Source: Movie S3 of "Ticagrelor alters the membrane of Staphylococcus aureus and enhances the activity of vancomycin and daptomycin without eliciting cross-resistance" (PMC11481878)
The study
The authors ask how ticagrelor acts on Staphylococcus aureus and the model species Bacillus subtilis, using stress reporter strains, fluorescent dyes, microscopy, resistant clones and lipid analysis.

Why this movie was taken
It belongs to a set of three time-lapses of B. subtilis, with vehicle (1% DMSO), ticagrelor (20 µg/mL) or nisin. This is the nisin one (10 µg/mL), filmed as a comparison for the ticagrelor movie. Green is SYTOX Green, a dye that does not cross an intact membrane, so green inside a cell reports dye entry. Red is FM 4-64, which stains the membrane to show cell shape. The grey layer looks like a transmitted-light image, but the legend does not say. One panel. The printed clock runs from 0.0 to 1.0 hours, although the legend says 0 to 0.6 hours; about 11 distinct frames suggest roughly 0.1 h per step. Scale bar 5 µm. The exact strain is not given in the legend.

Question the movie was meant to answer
Does SYTOX Green enter the cells during nisin treatment, and if so, when and in which cells?

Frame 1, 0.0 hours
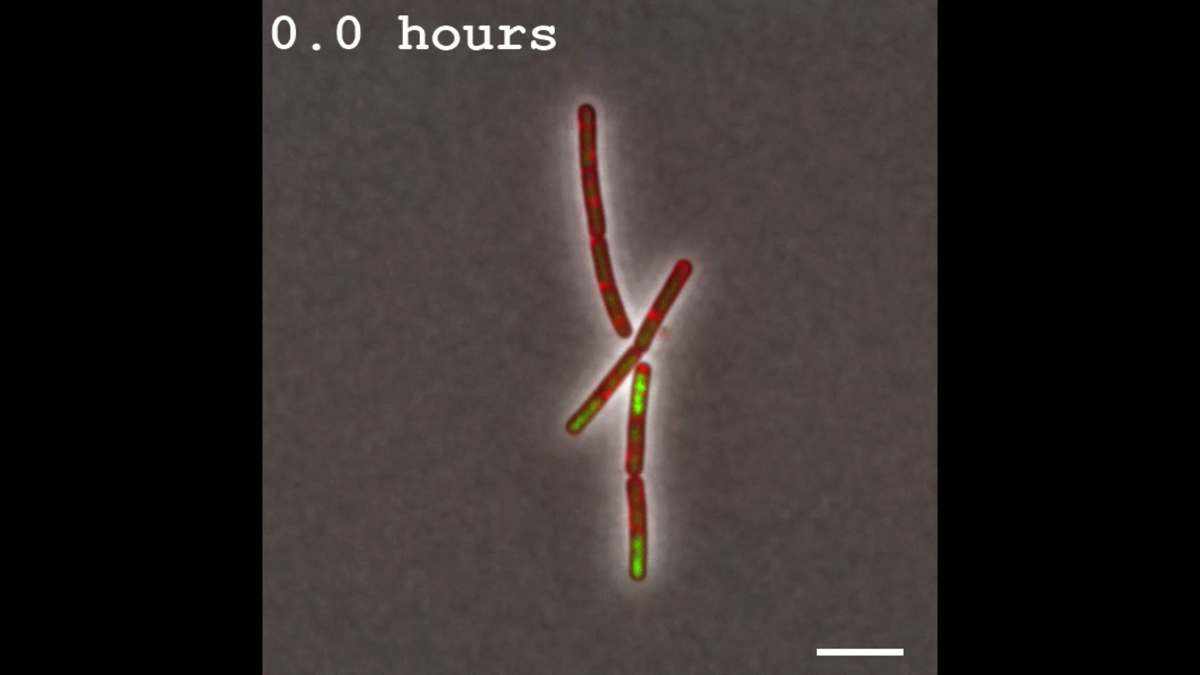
These are *Bacillus subtilis* rods, growing as short chains in which sister cells stay joined end to end after division. Each cell is enclosed by one cytoplasmic membrane inside a thick peptidoglycan wall. The membrane holds ion gradients and keeps SYTOX Green away from the DNA, where the dye becomes strongly fluorescent on binding. In other work, nisin binds lipid II, the membrane-anchored wall precursor, which blocks wall synthesis and assembles pores. The experiment asks whether and when those pores let dye into each cell.

Permeability already differs between neighbours at clock zero. SYTOX is strong in both end compartments of one chain and moderate in an end compartment of the chain it touches, while the remaining compartments are dim. The signal is patchy within the cell interior, as expected for dye on nucleoids. It drops sharply along the chain, in places near FM 4-64 cross-bands, so the septa there have probably already sealed sisters into separate compartments that can fail independently.

The rods still look smooth and phase-dark, so even the dye-positive cells have not visibly lysed. They may have been breached by nisin before imaging began, or already damaged; one frame cannot decide. The faint signal elsewhere rises over the cell bodies and falls at the septa, so it looks like slight dye entry rather than background; the vehicle cells show no such signal at clock zero.

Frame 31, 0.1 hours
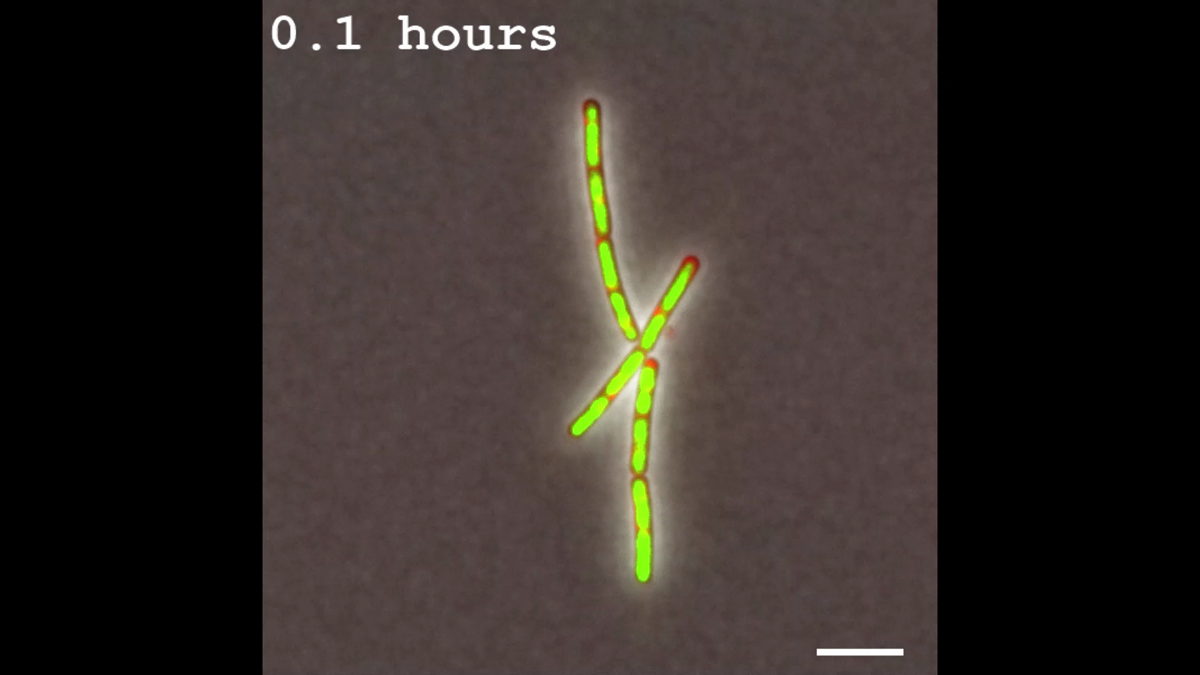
The nisin-treated cells have lost their membrane barrier to SYTOX almost together: within one roughly six-minute step, every compartment in all three chains has gone from dim or partly stained to intensely stained. This probably reflects lipid II-bound nisin pores, which in *Lactococcus* also let SYTOX in and raise its signal rapidly [PMC4094520]. The early differences between neighbours now look more like differences in timing than lasting resistance. The signal is saturated in most bodies, so cells can no longer be ranked.

SYTOX fills long central bodies but leaves gaps at septa and some poles, consistent with dye held mainly on nucleoids. FM 4-64 changes too: its signal rises by about half and now fills the rods instead of edging them, leaving only bright bands and spots. Dye may be reaching the interior through the breached membrane, though SYTOX light leaking into this signal or a general rise in brightness could contribute. The rods stay smooth and phase-dark, so the wall still holds their shape: this is permeabilisation without overt lysis. The chains are about 3–4% longer, against roughly 17% for vehicle cells over the same clock step, so elongation is strongly slowed but has not stopped.

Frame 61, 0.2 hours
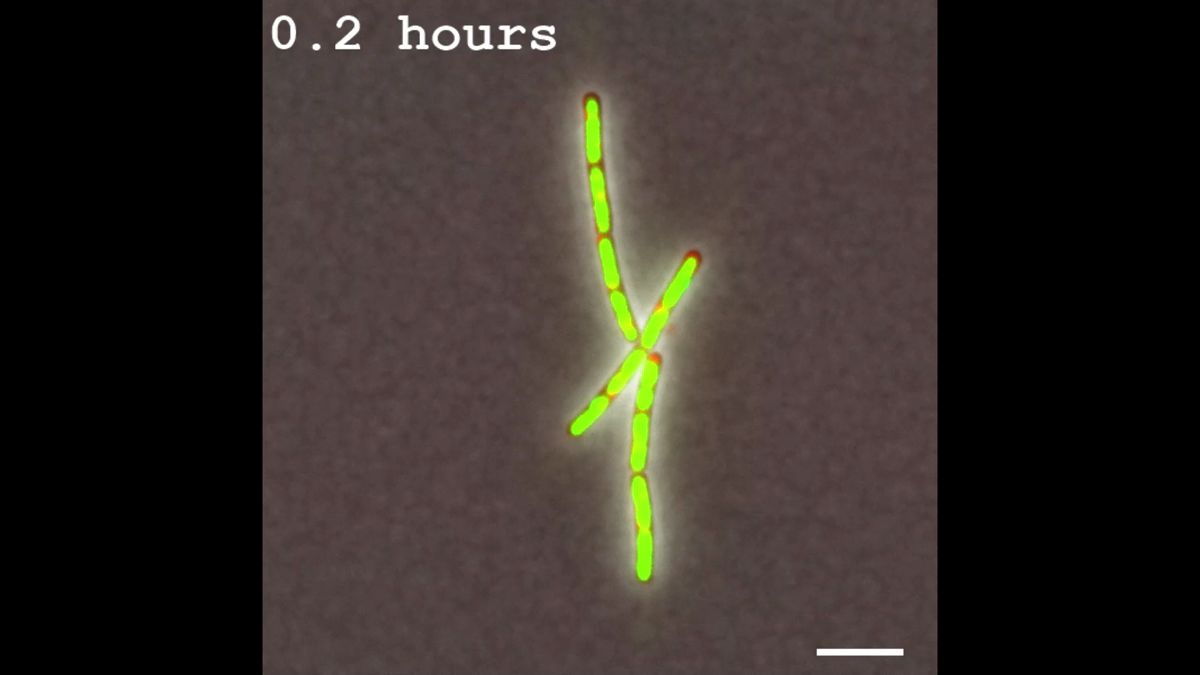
The breached cells keep taking up SYTOX while their walls still hold them in shape. All compartments remain saturated, but the unsaturated glow around the chains has grown by roughly two-thirds and the dye-poor gaps at several septa have brightened, so more dye is bound in total. The stained bodies have become fuller: in the end cell of the longest chain, a small polar patch has merged with the main body, and the notch in its neighbour has largely filled. More dye on the DNA, some binding to RNA, or nucleoids loosening as ionic conditions change could each contribute; glare from saturated signal exaggerates the apparent width. Gaps persist at most septa, so the compartments still look separate, and every rod stays phase-dark with no visible bursting.

The three chains have each lengthened by roughly 2–3%. That is far slower than the vehicle cells, which gain nearly 20% in the same clock step. Residual wall synthesis, autolytic wall loosening or passive relaxation of the envelope could explain it; dye entry alone does not show that growth or viability has ended.

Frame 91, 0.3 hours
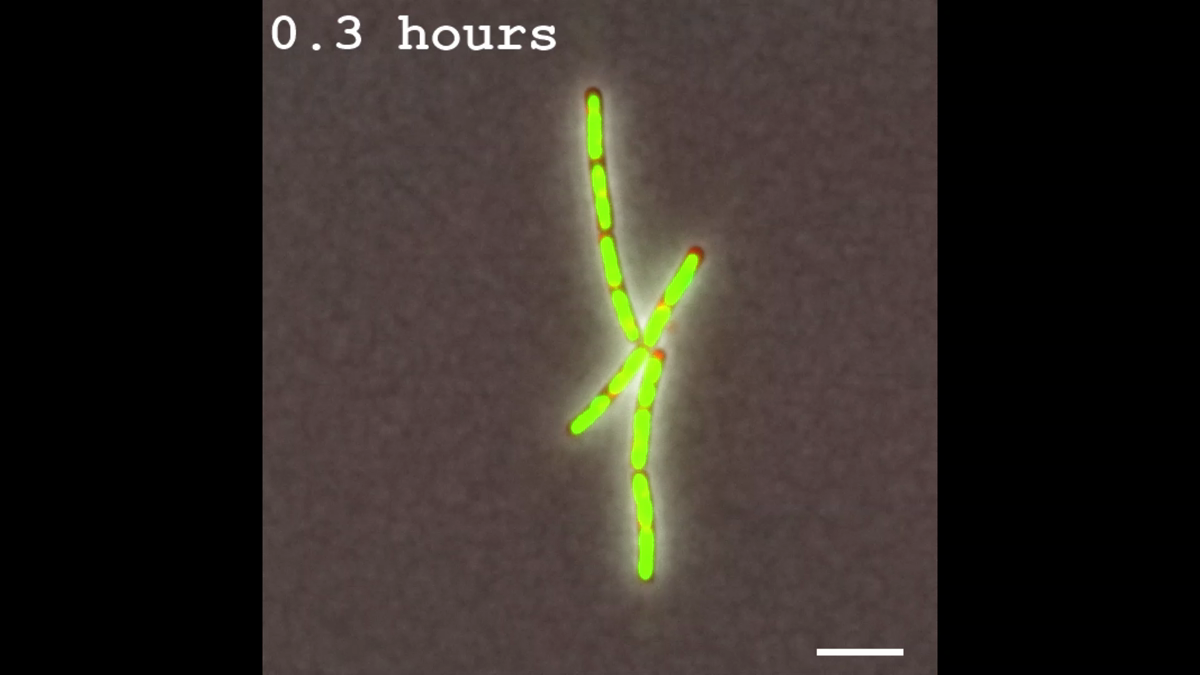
The permeabilised cells still hold together as walled, slowly lengthening chains. Every compartment remains saturated with SYTOX and every rod stays phase-dark, with no visible lysis. All three chains have again lengthened by roughly 1.5–2.5%, in the same direction as before, so measurement jitter is a less likely explanation. Pressure loss through pores should shorten a stretched wall, so some turgor and wall synthesis probably persist, or autolysins are loosening the wall so that it yields. Neither stain separates these.

Dye uptake is slowing rather than finished. The glow around the chains rises by only about another tenth, the stained bodies are very slightly fuller, and the narrow gaps between neighbouring bodies in the lower chain have partly filled. The notch midway along the second cell of the longest chain is unchanged. Binding sites are probably close to full, or dye outside and inside is nearing balance. Dye-poor gaps still mark most septa, so the nucleoids probably remain confined to their own compartments.

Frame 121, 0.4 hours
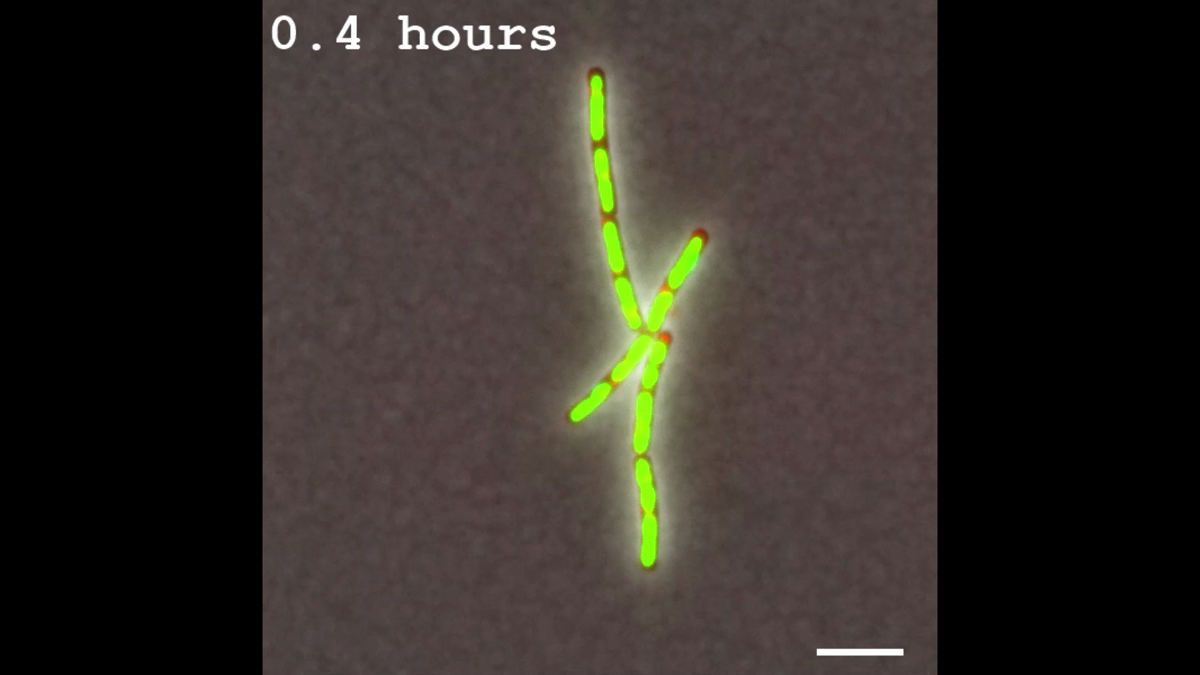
The permeabilised cells keep slowly lengthening while their SYTOX-stained regions draw back from the septa. All three chains are about 3–4% longer. The vehicle chains also make an unusually large jump in this clock step, about a third against a fifth before, so if the movies shared their timing the interval was longer than the rounded clock shows and the true pace did not rise. Residual growth with some turgor and wall synthesis, or autolytic loosening of the wall, could both drive it.

The dye-poor gaps at most septa have widened. In the outer half of the lower chain, the narrowing between the last two stained bodies has deepened. It lies at an FM 4-64 band, where the early stain stopped at clock zero, so it marks a septum between sister compartments rather than one nucleoid splitting. The unsaturated glow around the chains is unchanged, so total bound dye has not clearly fallen. Nucleoids drawing in, or dye leaving the cytoplasm, fits better than bleaching, though a small focus change could add to it. No compartment has lost its stain or visibly lysed.

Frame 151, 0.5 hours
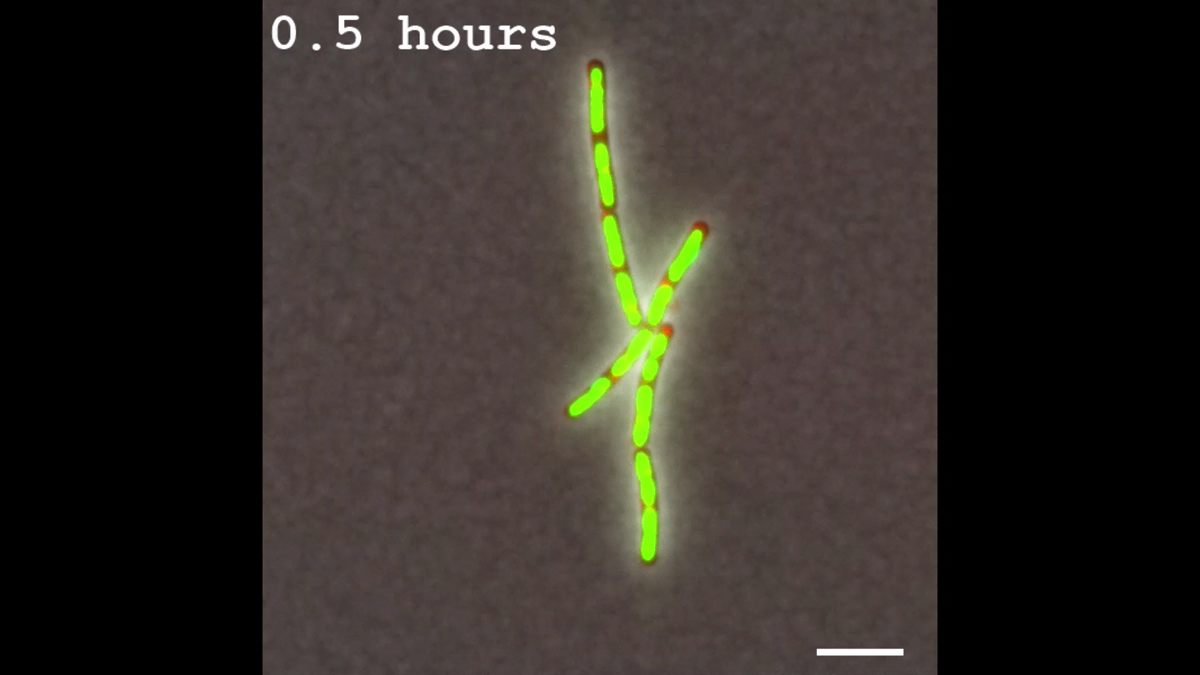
The permeabilised chains are still holding together, and their extension has slowed. Each chain is only about 1–1.5% longer than at 0.4 hours, close to what can be measured, against roughly 3–4% over the previous step. Even if that earlier interval was longer than the clock suggests, the pace has dropped. Growth failing as nisin ties up lipid II and energy runs down would fit, as would passive or autolytic loosening of the wall that runs its course. The central chain is bending at its middle septum, where the tip of the longest chain presses on it, so the lengthening chains probably push on one another.

The SYTOX-stained bodies are marginally slimmer and more lobed, as at the free polar end of the longest chain and in the lower chain's end cell beside the other chains. The gap at the septum between the lower chain's last two compartments is a little clearer. The glow around the chains has still not fallen, so this is more likely dye or DNA redistributing inside the cells than a general loss of signal. No compartment has cleared its dye, and none has visibly lysed.

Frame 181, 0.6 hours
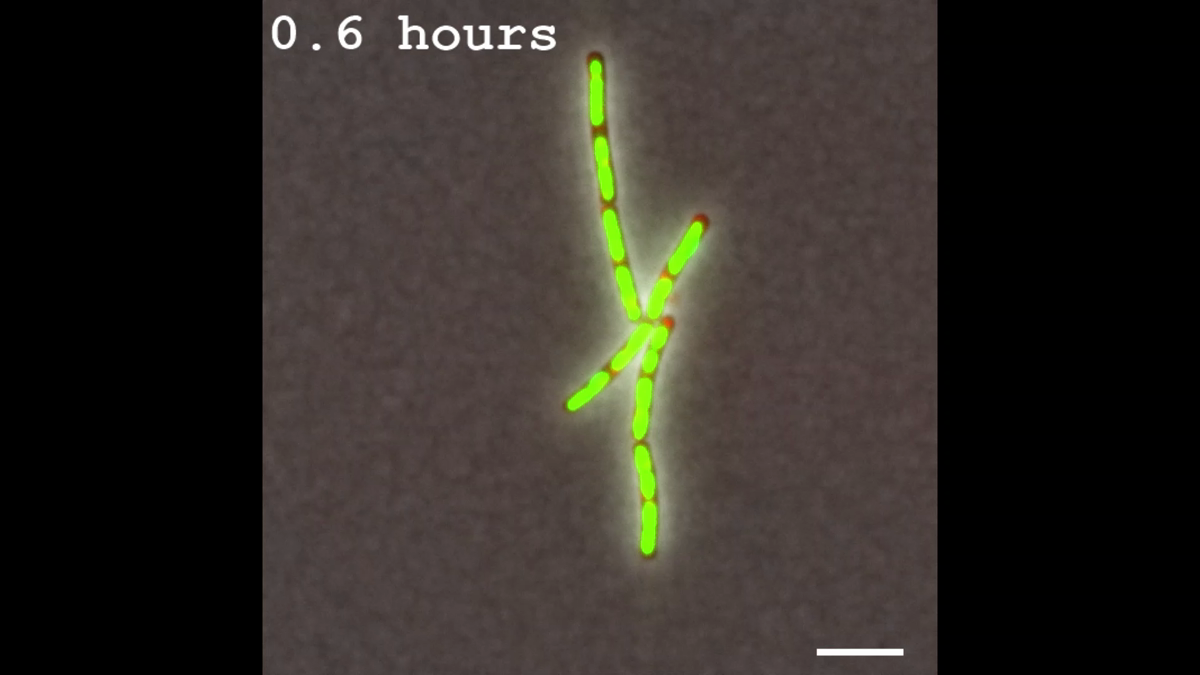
The permeabilised cells remain intact and nearly static, with extension still slow. Each chain is only about 1–1.5% longer, close to the measurement limit, as in the previous step. This second small change supports the slowdown suggested at 0.5 hours and makes steady residual growth less likely. Wall synthesis may be failing as nisin ties up lipid II and energy runs down, or wall loosening may be running its course; neither dye separates these.

SYTOX remains on the DNA in every compartment, but some stained bodies are again slightly slimmer. The septal gap between the lower chain's last two compartments, toward its free pole, is more distinct. At its other end, beside the other chains, the notch that divides the stain of the end cell is a little deeper. That cell held one continuous early stain at clock zero, so its two lobes are probably sister nucleoids in one compartment. The glow around the chains falls by only a few percent, so nucleoid compaction and a small loss of dye both remain possible. The rods stay phase-dark and none visibly lyses, so lost membrane integrity and wall failure remain uncoupled here.

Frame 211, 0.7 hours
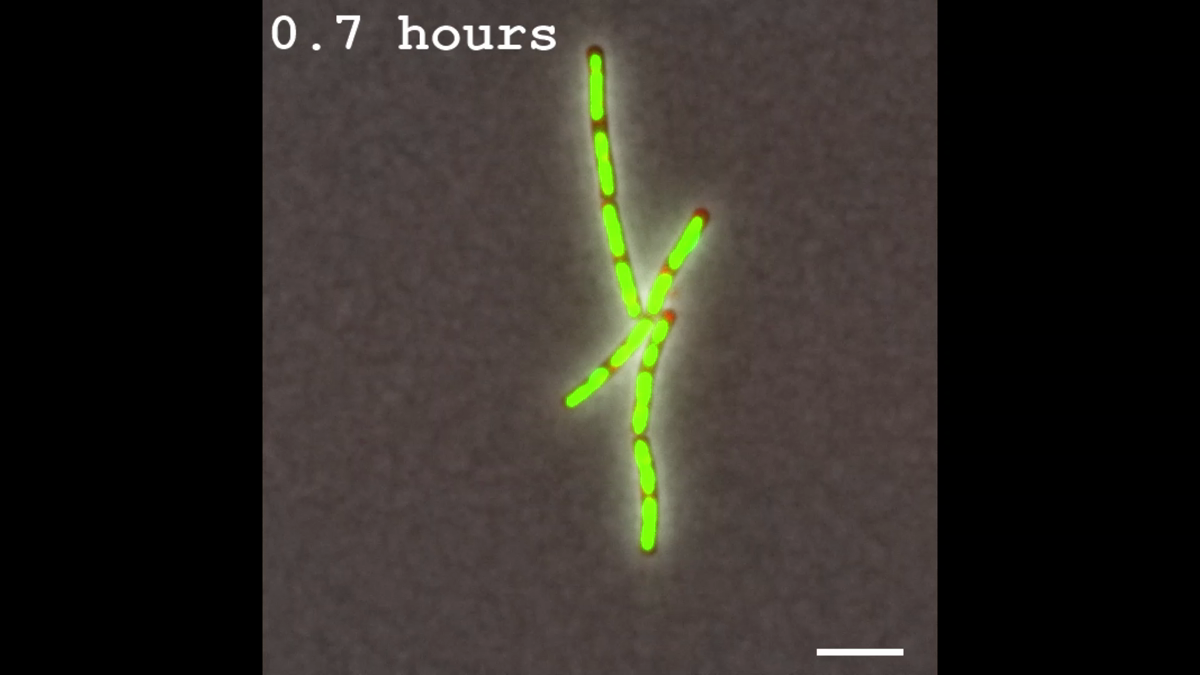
The breached cells have settled into a near-static state: still walled, still joined in chains, and still holding SYTOX on their DNA, with no visible collapse. Each chain is at most about 1% longer, the third such small step in a row. Any remaining extension is therefore far below the pace seen up to 0.4 hours, as expected if wall synthesis has largely failed or passive wall loosening has run its course. The whole group moved together, so that displacement is drift rather than growth.

Most stained bodies are unchanged, but the lower chain's last two compartments, toward its free pole, are now almost completely parted by a dye-poor septal gap. At the chain's other end, the two lobes in the end cell narrow slightly and remain joined. Stain is not visibly spreading or mixing between compartments. The retained stain shows that DNA remains inside, but bound dye cannot tell whether the nisin pores are still open. The phase-dark rods likewise show envelopes that hold their shape, not membranes that work.

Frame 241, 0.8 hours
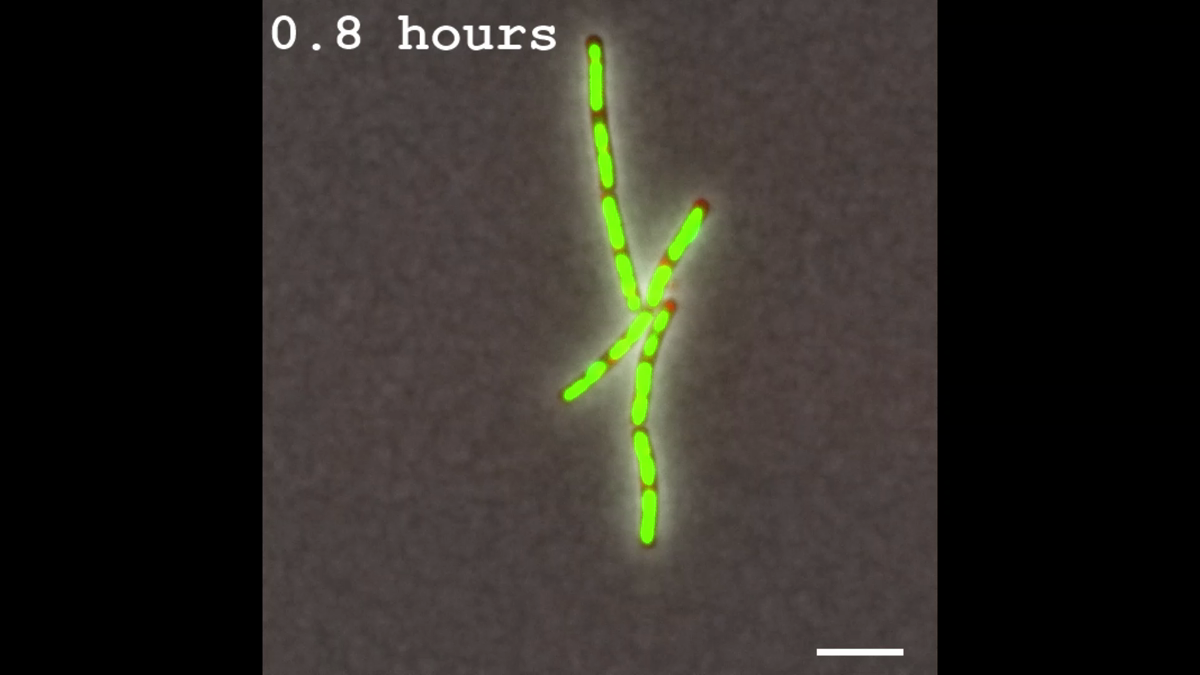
The permeabilised cells have not fully stopped: all three chains lengthen again, by roughly 1–2%, most clearly in the lower chain. Each step is near the measurement limit, but four in the same direction make jitter unlikely, so "near-static" at 0.7 hours was slightly too strong. Weak residual wall synthesis or continuing autolytic loosening under remaining turgor could sustain this creep.

Several SYTOX-stained bodies are slimmer and more lobed. In the central chain, the cell just below the contact point now shows a notch midway along its stain, and the second cell of the longest chain is more clearly notched at its middle, where an FM 4-64 spot sits. The lower chain's end cell beside the other chains changes most: its stained area falls by about a sixth and its two lobes are joined only by a narrow bridge. The glow around the chains also falls by about 5%, so a slight loss of bound dye or bleaching is now supported, though compaction remains possible. Every compartment keeps its stain and every rod stays phase-dark, with no visible lysis, about 0.7 hours after the abrupt dye entry.

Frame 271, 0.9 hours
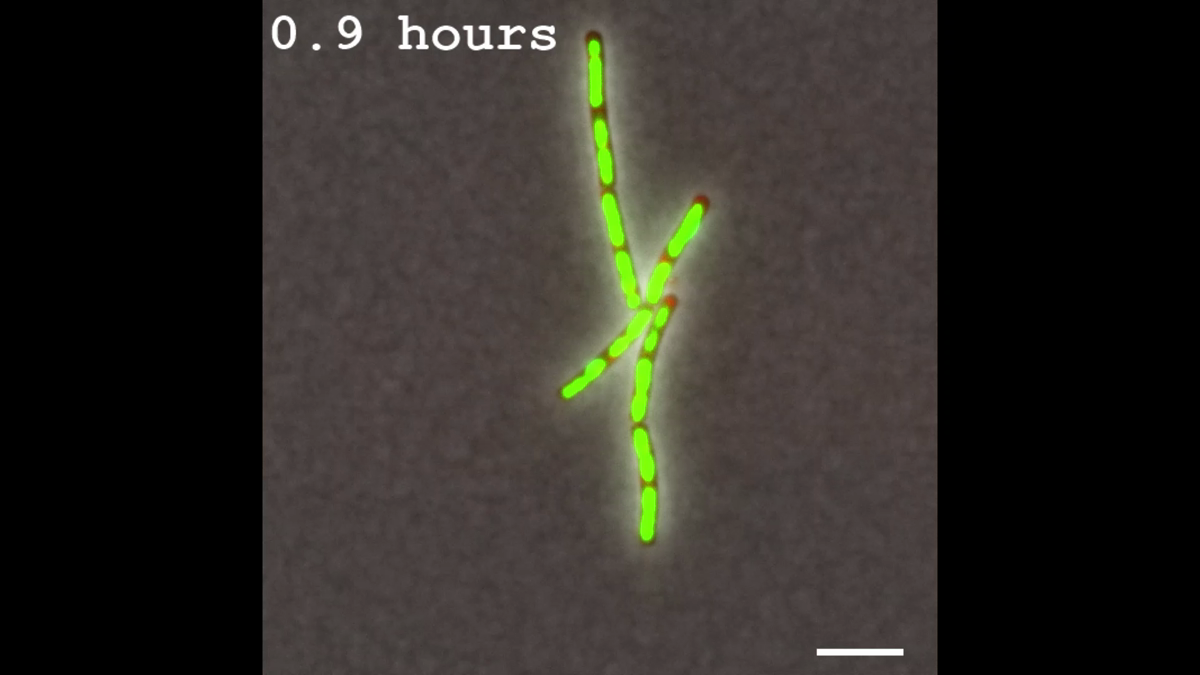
The breached cells persist as walled, chained rods, and their extension is again barely measurable: all three chains are about 0.5–1% longer. So small a step cannot be taken as evidence of continuing wall synthesis, although its direction is the same in every chain.

The clearest change is in the lower chain's end cell beside the other chains, where the SYTOX-stained DNA now forms two nearly separate bodies and the stained area shrinks by about a fifth. No FM 4-64 band lies between them, so these are probably sister nucleoids sharing one compartment, exposed as signal falls below saturation or drawn apart by compaction; active segregation is not needed to explain it. In the second cell of the longest chain the notch barely deepens and the stain stays continuous. A fading FM 4-64 spot, present since clock zero, sits there, so that constriction may mark a forming division site. Every compartment keeps its stain and phase-dark body, with no visible lysis.

